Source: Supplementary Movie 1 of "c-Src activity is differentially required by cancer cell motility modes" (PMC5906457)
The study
The authors use human A375 melanoma cells, which carry the BRAF V600E mutation. They test clinically used inhibitors of oncogenic signalling pathways, and altered forms of Src, for effects on cell adhesion, shape and migration on coated or uncoated glass, in collagen gels and under confinement.

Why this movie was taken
It is the untreated control for time-lapse movies in which a drug is added to already attached cells. One A375 cell is plated on fibronectin-coated glass (25 µg/mL in the movie legend) and receives no drug. It expresses paxillin tagged with EGFP, a marker of focal adhesions, the sites where the cell attaches to the matrix; the label in the frames reads Paxillin-EGFP. Single greyscale panel, widefield fluorescence of the ventral (glass-facing) cell surface. The printed clock runs from 0 to 118 min over 60 frames, about 2 min apart. No scale bar is given in the legend.

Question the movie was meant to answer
Without any drug, what do the paxillin-marked adhesions, the spread area and the outline of the cell do over about two hours?

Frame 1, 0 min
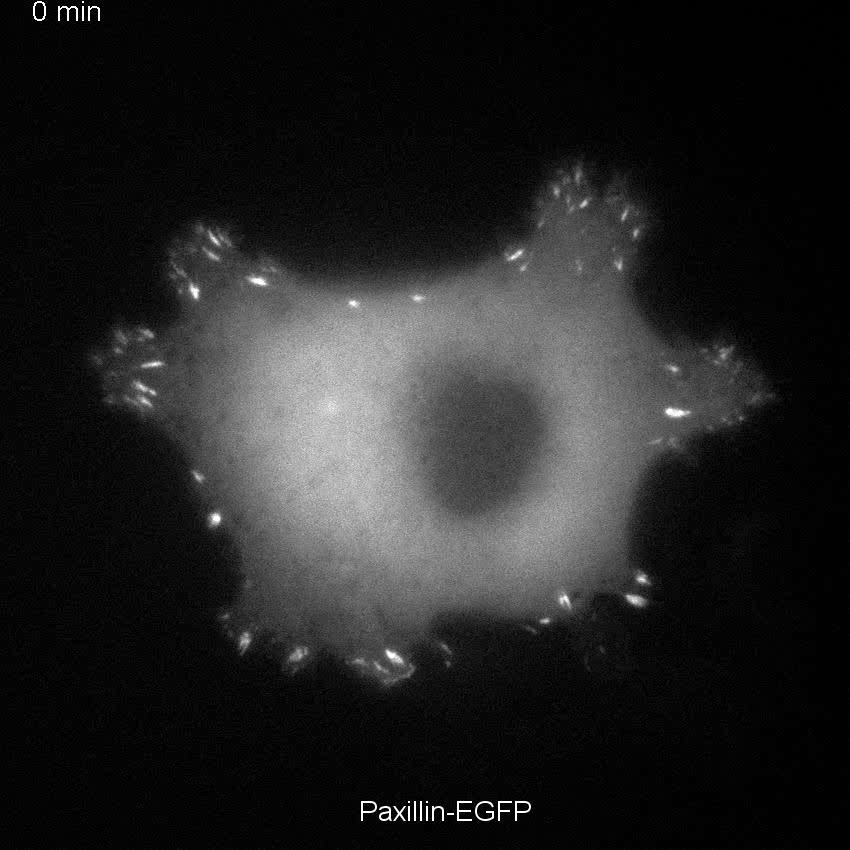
This A375 melanoma cell grips fibronectin through integrins, whose cytoplasmic tails recruit talin, vinculin, FAK and paxillin and so couple the matrix to actin. In other adherent cells, small adhesions form beneath protruding lamellipodia. They then either disassemble within minutes or mature and elongate as myosin II pulls on them, while Src and FAK phosphorylate paxillin and promote turnover. BRAF V600E keeps ERK signalling high, which probably also influences this cycle. With no drug added, the movie asks how far adhesions, spread area and outline change on their own, the baseline against which drug effects must be judged.

At the start the cell is well spread but not clearly polarised, anchored by several protrusions around its perimeter rather than by one leading edge. Paxillin is concentrated there in short, mostly radially aligned streaks, as expected if actomyosin pulls them toward the cell centre. Finer puncta near the tips of the broad lobes are probably younger adhesions. Between lobes the edge bows inward with few adhesions, consistent with contractile tension spanning the anchor points. Much paxillin is unassembled, filling the thick cell body as a diffuse cytosolic pool and largely excluded from the nucleus; this out-of-focus haze could hide faint central adhesions. One frame cannot show which lobes are advancing or retracting.

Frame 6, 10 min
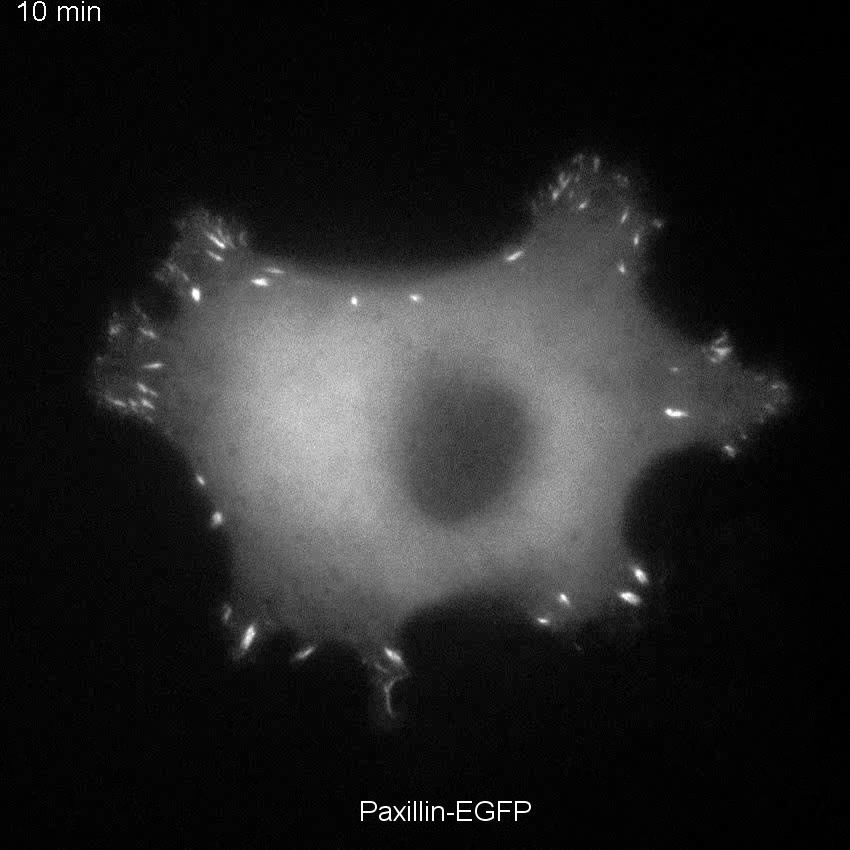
The cell is remodelling its grip locally while staying anchored overall. The largest adhesion, the bright one at the base of the lobe nearest the nucleus, holds its position on the fibronectin for all 10 min, and the other large ones shift inward by only a fraction of their length. At the lobe tips, fine paxillin puncta are replaced every few minutes. That same right-hand lobe creeps outward, gaining adhesions at its tip and flanks as weaker ones at its base fade, probably actin-driven protrusion coupled to adhesion turnover. The upper and far-left lobes also push forward with fine puncta near their edges.

On the opposite side from the two upper lobes, small adhesions vanish within about 4 min, and the edge there pulls in to form a deeper, smoother bay. Loss of anchorage probably lets actomyosin tension draw the membrane back between the surviving sites. One neighbouring adhesion brightens and elongates, perhaps reinforced by the load. A thin paxillin-containing process also grows from the lower margin; because it reaches beyond the earlier edge, it is not simply a retraction fibre. Gains slightly outweigh losses, so spread area rises by only 1–2%. The nucleus shifts away from the right-hand lobe by about a seventh of its diameter, so it moves independently of that lobe's advance.

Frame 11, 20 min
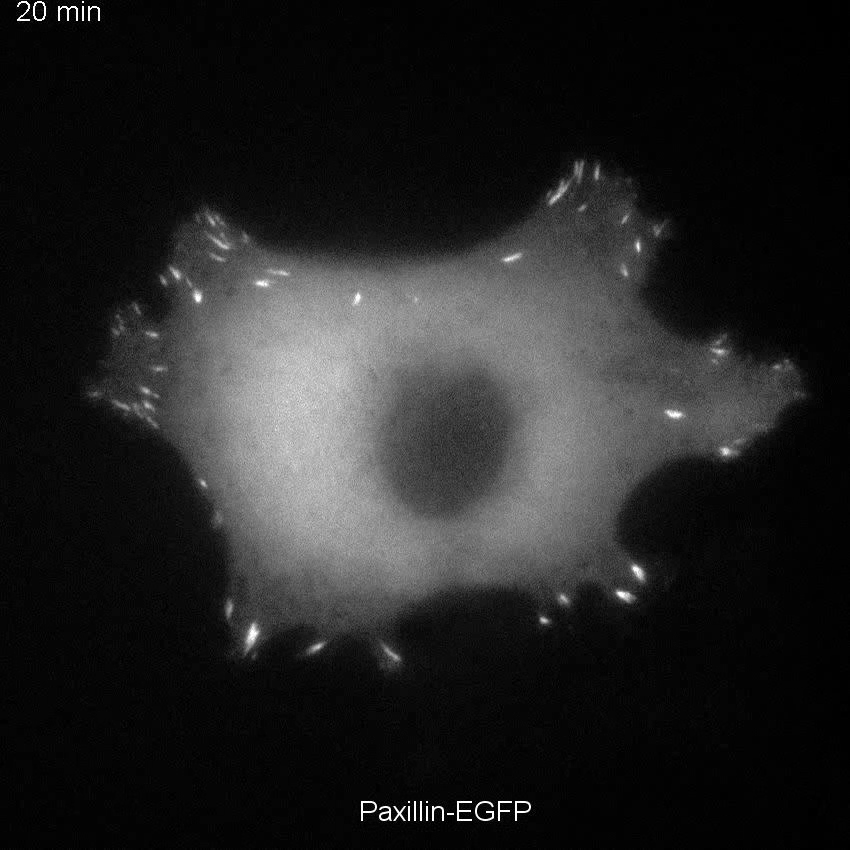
The cell is consolidating its anchorage at some sites and releasing it at others, with losses slightly exceeding gains. At the upper lobe on the nuclear side, many fine tip puncta give way to fewer, longer streaks as the tip draws back slightly. These streaks move inward by roughly half their own length while they form. This fits adhesions maturing under actomyosin pull while slipping, or adding paxillin at their inner ends and losing it outside; merging of neighbours is also possible. The adjacent lobe instead keeps extending, with paxillin at its new tip, while its large base adhesion stays put.

The thin lower process lasts until about 16 min, then withdraws by 20 min. Its root adhesion remains, so this exploratory extension failed to establish a lasting foothold. Along the lower margin the membrane pulls into sharper arcs between persistent adhesions, while the concave upper edge begins to move outward.

Turnover is selective: one of two neighbouring adhesions beneath that upper edge fades gradually while the other elongates. The nucleus shifts further from the extending lobe and slightly toward the upper edge, by about an eighth of its diameter. Most large adhesions move much less, so this is mainly internal movement, probably from unbalanced cytoskeletal forces, not whole-cell migration.

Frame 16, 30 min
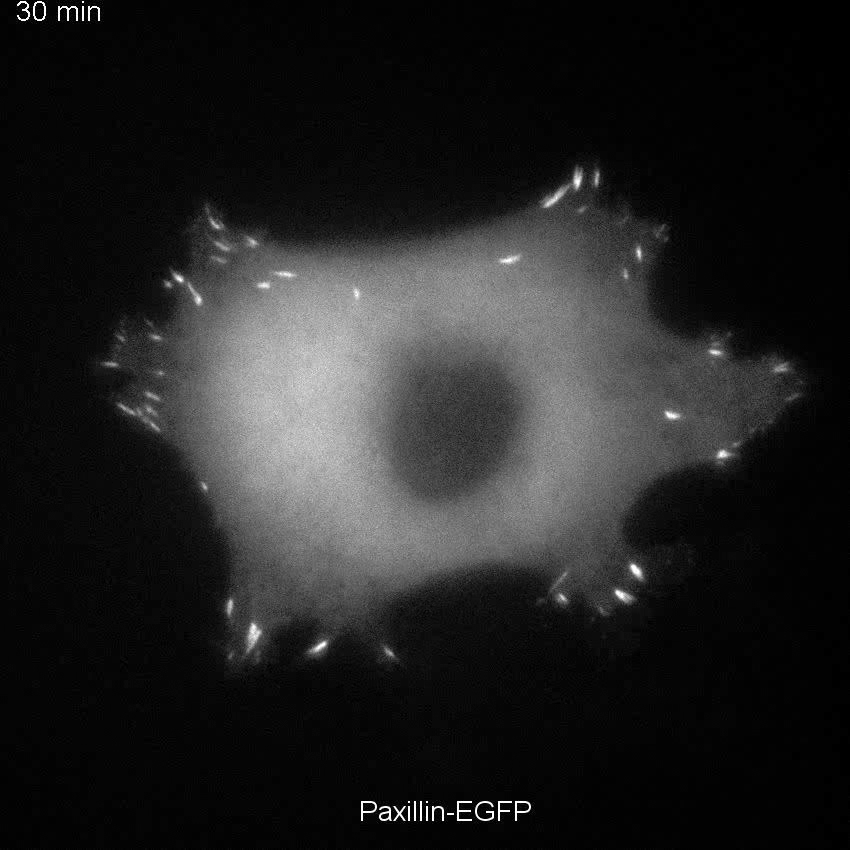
The cell body is now shifting within a largely fixed set of anchors. The upper concave edge bulges outward and flattens, the lower bay deepens, and the nucleus moves the same way, toward the upper edge, while most large adhesions stay put. Cortical contraction from below could push the body across, or tension along the upper edge could have eased; paxillin alone cannot distinguish these. Area lost below is roughly matched by area gained above, so this is redistribution rather than collapse.

At the lower corner nearest the right-hand lobe, one adhesion beside the deepening bay disappears by about 26 min, and an elongated one forms close by by 30 min, possibly taking up tension along the retreating margin. Faint, thin protrusions with fine paxillin puncta also spread beyond that corner's older anchors.

Elsewhere, streaks lengthen at the upper lobe on the nuclear side, while the far-left lobe loses its outermost tip. The right-hand lobe has stopped extending, but tip puncta there consolidate into a streak, consistent with maturation as protrusion pauses.

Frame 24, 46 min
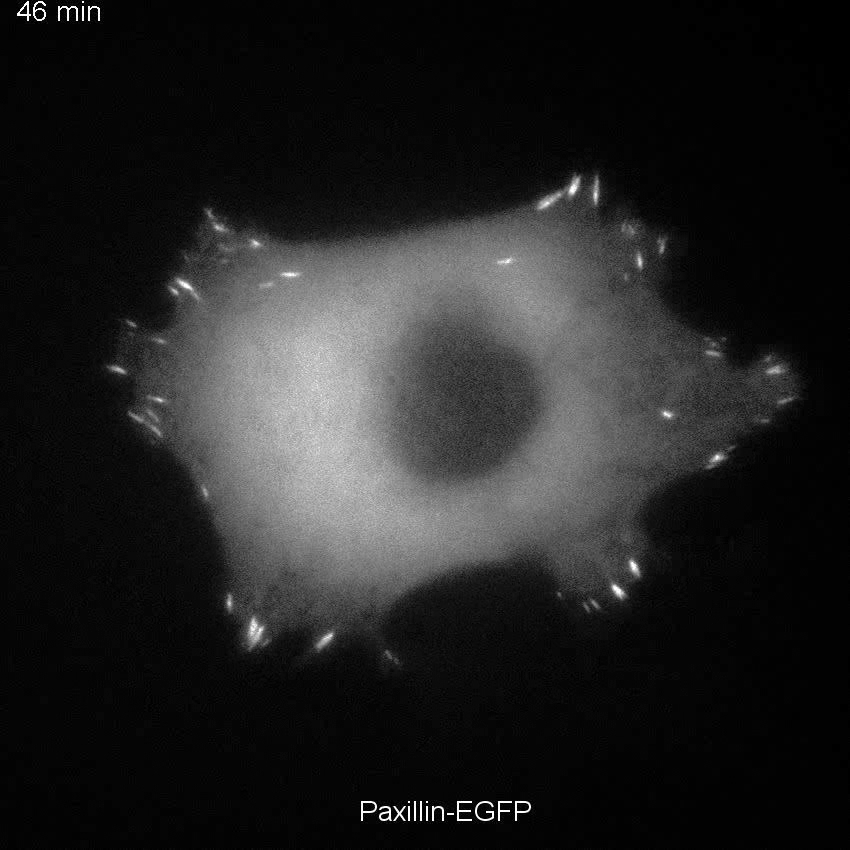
The cell is smoothing its outline around anchors that mostly persist, as the nucleus moves. Over these 16 min the nucleus travels about a fifth of its diameter toward the right-hand and upper lobes and changes outline. The bays flanking the right-hand lobe become shallower, while the far-left lobe draws in and its tip adhesions re-form or slide slightly inward. This could hint at a weak polarity, but the centre of the spread area barely moves, so it is not migration. The bays refill with few new adhesions, so either protrusion or eased edge tension could explain it; paxillin cannot tell these apart.

Turnover stays selective. The isolated adhesion beneath the upper edge fades away by about 44 min and a neighbour weakens, whereas streaks at the upper lobe persist and one lengthens, consistent with sustained load. The once-large anchor in the middle of the lower margin dwindles to a tag with tiny puncta.

At the lower right corner the elongated streak seen at 30 min is gone by 34 min, so it was a brief event, and the adhesion beside the bay shrinks to a dot. The faint outer sheet on the right withdraws, but two small adhesions remain where the lower protrusion had spread. Exploration here therefore fails on one side and gains a small foothold on the other.

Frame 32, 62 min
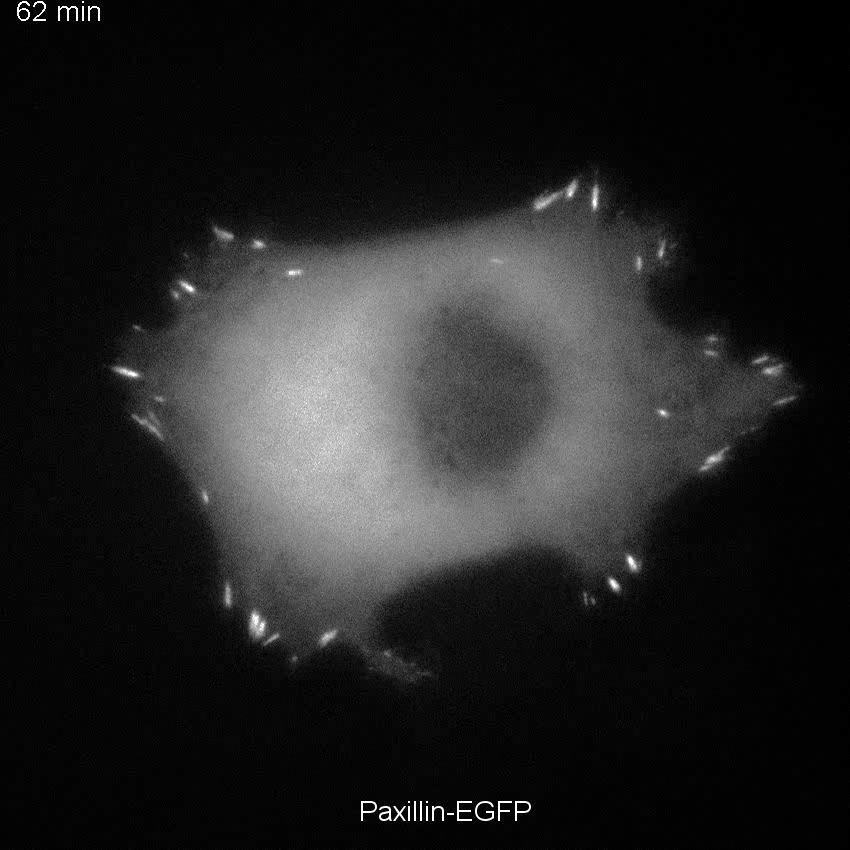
The cell keeps its perimeter anchors but simplifies and tightens them, while testing new ground along the lower margin. At the far-left and upper-left lobes, several small adhesions disappear, while a far-left streak lengthens and a tip cluster consolidates. Around the perimeter, most tracked adhesions end slightly further inward, most clearly at the lower corners, and a streak along the lower flank of the right-hand lobe elongates. Together these changes fit actomyosin load strengthening the adhesions that survive, with the inward ones slipping on the fibronectin or being rebuilt at their inner ends.

From the lower margin, a small paxillin-positive tag spreads into a ragged fan, mostly after 54 min. It holds faint signal but no strong streaks, so it is probably a ruffling, actin-driven protrusion not yet firmly attached. By about 58 min a second, smaller point with faint paxillin appears on the other side of the neighbouring anchor.

Under the upper edge, another isolated adhesion gradually fades. The nucleus drifts a little further toward the right-hand lobe and narrows, but the notch above that lobe deepens again while the bay below it fills slightly. The earlier hint of polarity has therefore not become a coordinated advance.

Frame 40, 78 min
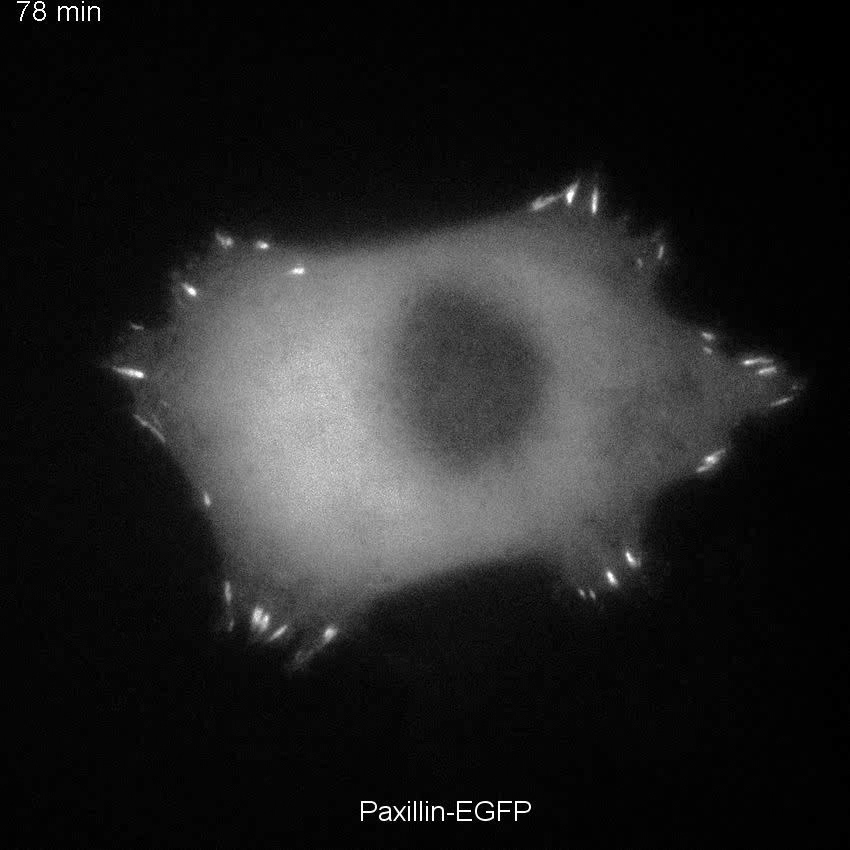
The cell is dismantling its inner adhesions and giving up its ragged fan, while its perimeter anchors mostly persist. The isolated adhesion inside the right-hand lobe dims progressively and is essentially gone by about 72 min. It fades almost in place, so its components probably disassembled gradually rather than being torn off. The weak adhesion under the upper edge also vanishes, leaving the grip still more peripheral.

The ragged fan at the lower margin thins into a spike by about 68 min and is withdrawn by 72 min, supporting the view that it never attached firmly. The smaller protrusion beside the neighbouring anchor, already present before the fan withdrew, persists and broadens with faint paxillin, so the cell keeps probing there.

The notch above the right-hand lobe fills in while its flanking adhesions barely move, so advancing membrane or eased edge tension could explain it. The nucleus drifts back away from that lobe but keeps moving toward the upper edge. Only its sideways movement has reversed, and since the spread area does not follow it, this still looks like movement within the cell rather than polarised migration.

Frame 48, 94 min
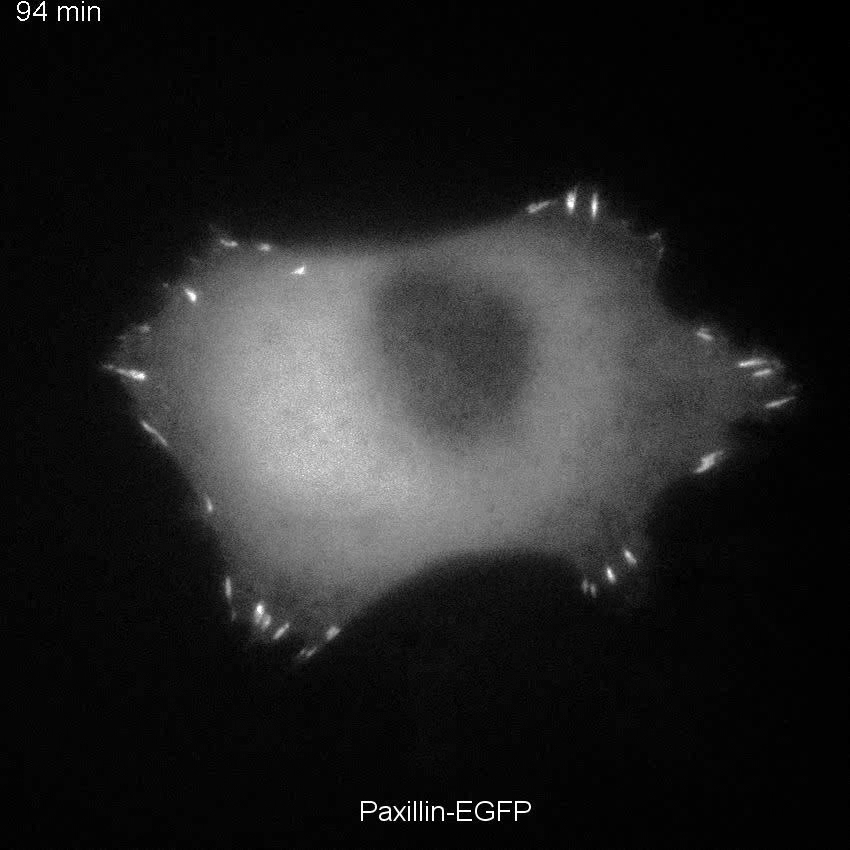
The cell is tightening modestly between its perimeter anchors while its nucleus makes its largest move so far. The lower bay deepens into a smoother arc, and the upper edge bows slightly inward. At 30 min one edge bulged as the other drew in; now both retract, which fits greater contractile tension or reduced outward push better than mass shifting across the cell. Spread area falls by about 1–2%.

Tip adhesions at the upper lobe on the nuclear side shorten slightly and sit a little further inward, so their outer ends may be disassembling or the adhesions may be slipping. Small adhesions on that lobe's flank largely fade and the flank draws in slightly, although the notch floor beside it stays where it was. The small lower probe draws in a little, but its faint paxillin condenses into short streaks, so this probe is gaining a foothold rather than failing. Paxillin also consolidates into a clearer streak below the far-left lobe.

The inner adhesion behind the upper-left lobe persists, so the inner adhesion loss noted earlier is selective. The nucleus moves more than a quarter of its diameter, mostly toward the upper edge and partly away from the right-hand lobe, far more than the anchors move. The force acting on it is therefore not simply displacement of the whole cell.

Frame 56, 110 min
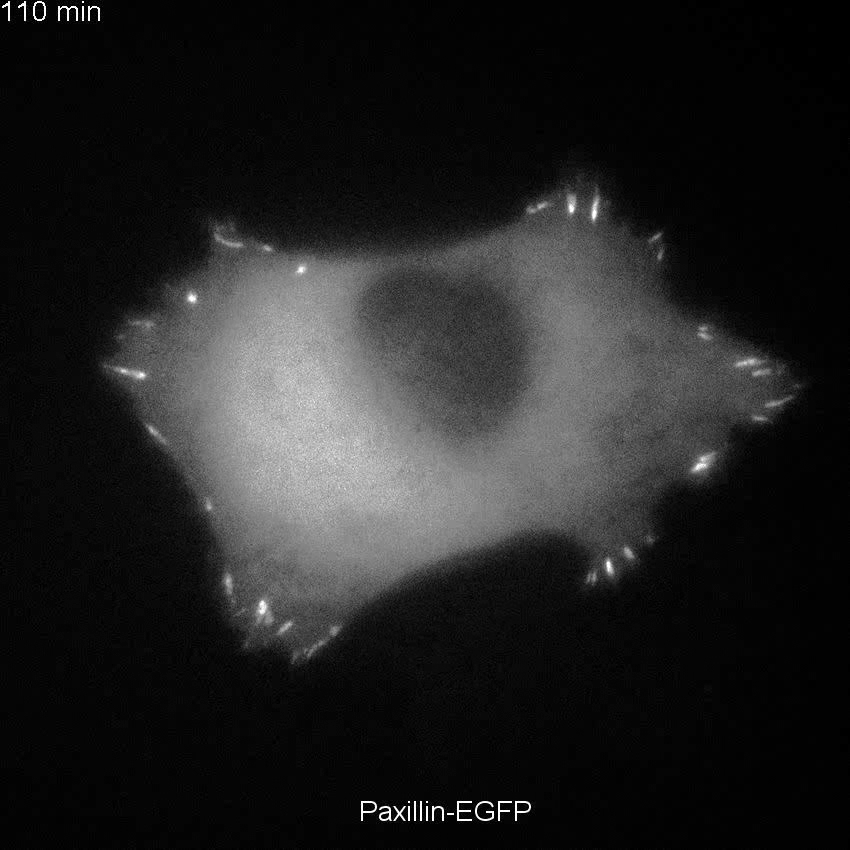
The cell regains some protrusive activity while staying on the same main anchors. Most of the change comes after about 104 min: faint, fine extensions appear beyond the tip of the upper lobe on the nuclear side, and the notch beside it fills as paxillin brightens into short streaks on that lobe's flank. New adhesions alongside the advancing edge favour actin-driven protrusion over eased tension alone, though both may contribute. A small adhesion also forms under the right-hand lobe, somewhat earlier, and another outside the lower right corner.

Tension persists elsewhere. The upper edge bows slightly further inward, and the lower bay deepens toward the lower right corner while its lower-left side barely moves; the anchors at the lower right corner shift inward with it. With some edges advancing as others retract, the tightening seen at 94 min was not a general contraction. At the upper-left and lower-left corners, paxillin forms streaks running along the margin, perhaps aligned with edge actin bundles; the lower-left one lies on the earlier probe, which has now lasted about 50 min. Both inner adhesions on the left become compact dots, possibly as load falls. The nucleus shifts slightly toward the upper left and flattens on one side, without whole-cell migration.

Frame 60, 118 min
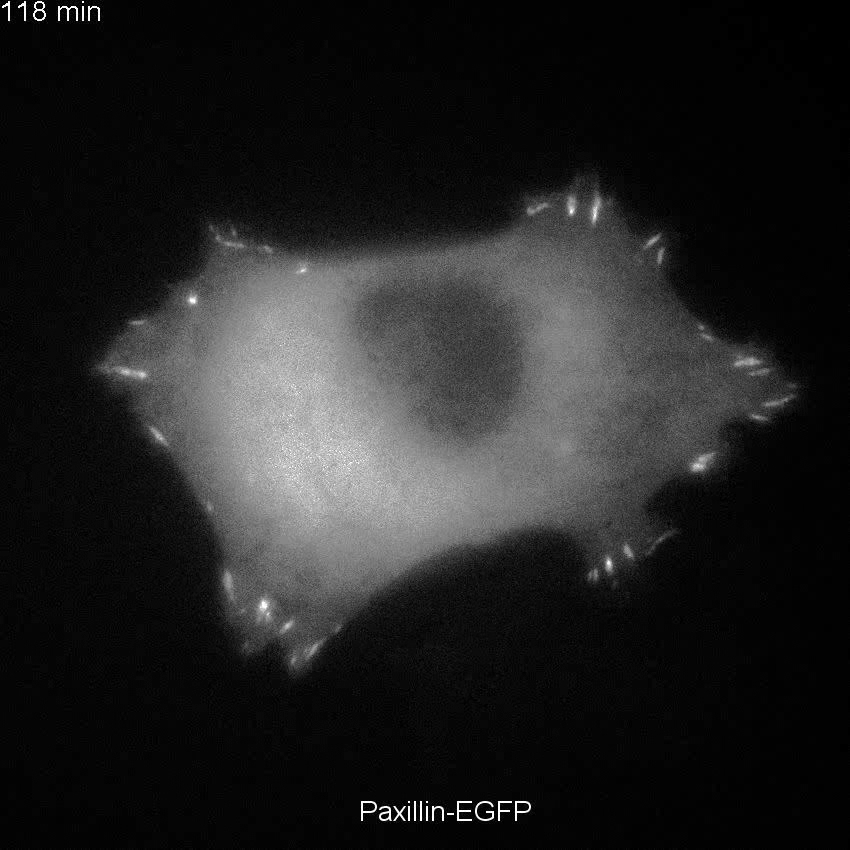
The cell ends the two hours still multipolar and held by its perimeter anchors, while it continues to probe and release ground locally. At the lower right corner, the small outer adhesion grows into a thin paxillin-containing process, mostly after 114 min. Its streak may be an adhesion maturing along an actin bundle, but earlier probes of this cell had mixed fates and the movie ends before this one is decided.

The edge draws in on either side of the large adhesion below the right-hand lobe, while that adhesion holds, consistent with tension between fixed anchors. The paired adhesions on that lobe's upper flank thin and the flank draws in, while the floor of the notch still fills a little and streaks on the neighbouring lobe lengthen, so the edge between the two lobes straightens. At the lower-left corner, beaded paxillin consolidates into a thicker streak as a cleft opens beside it, probably under load.

Spread area changes little in this interval. Without drug, then, this cell turns over individual adhesions, draws the survivors slowly inward and reshapes its edges without collapsing, losing its grip generally or migrating as a whole.

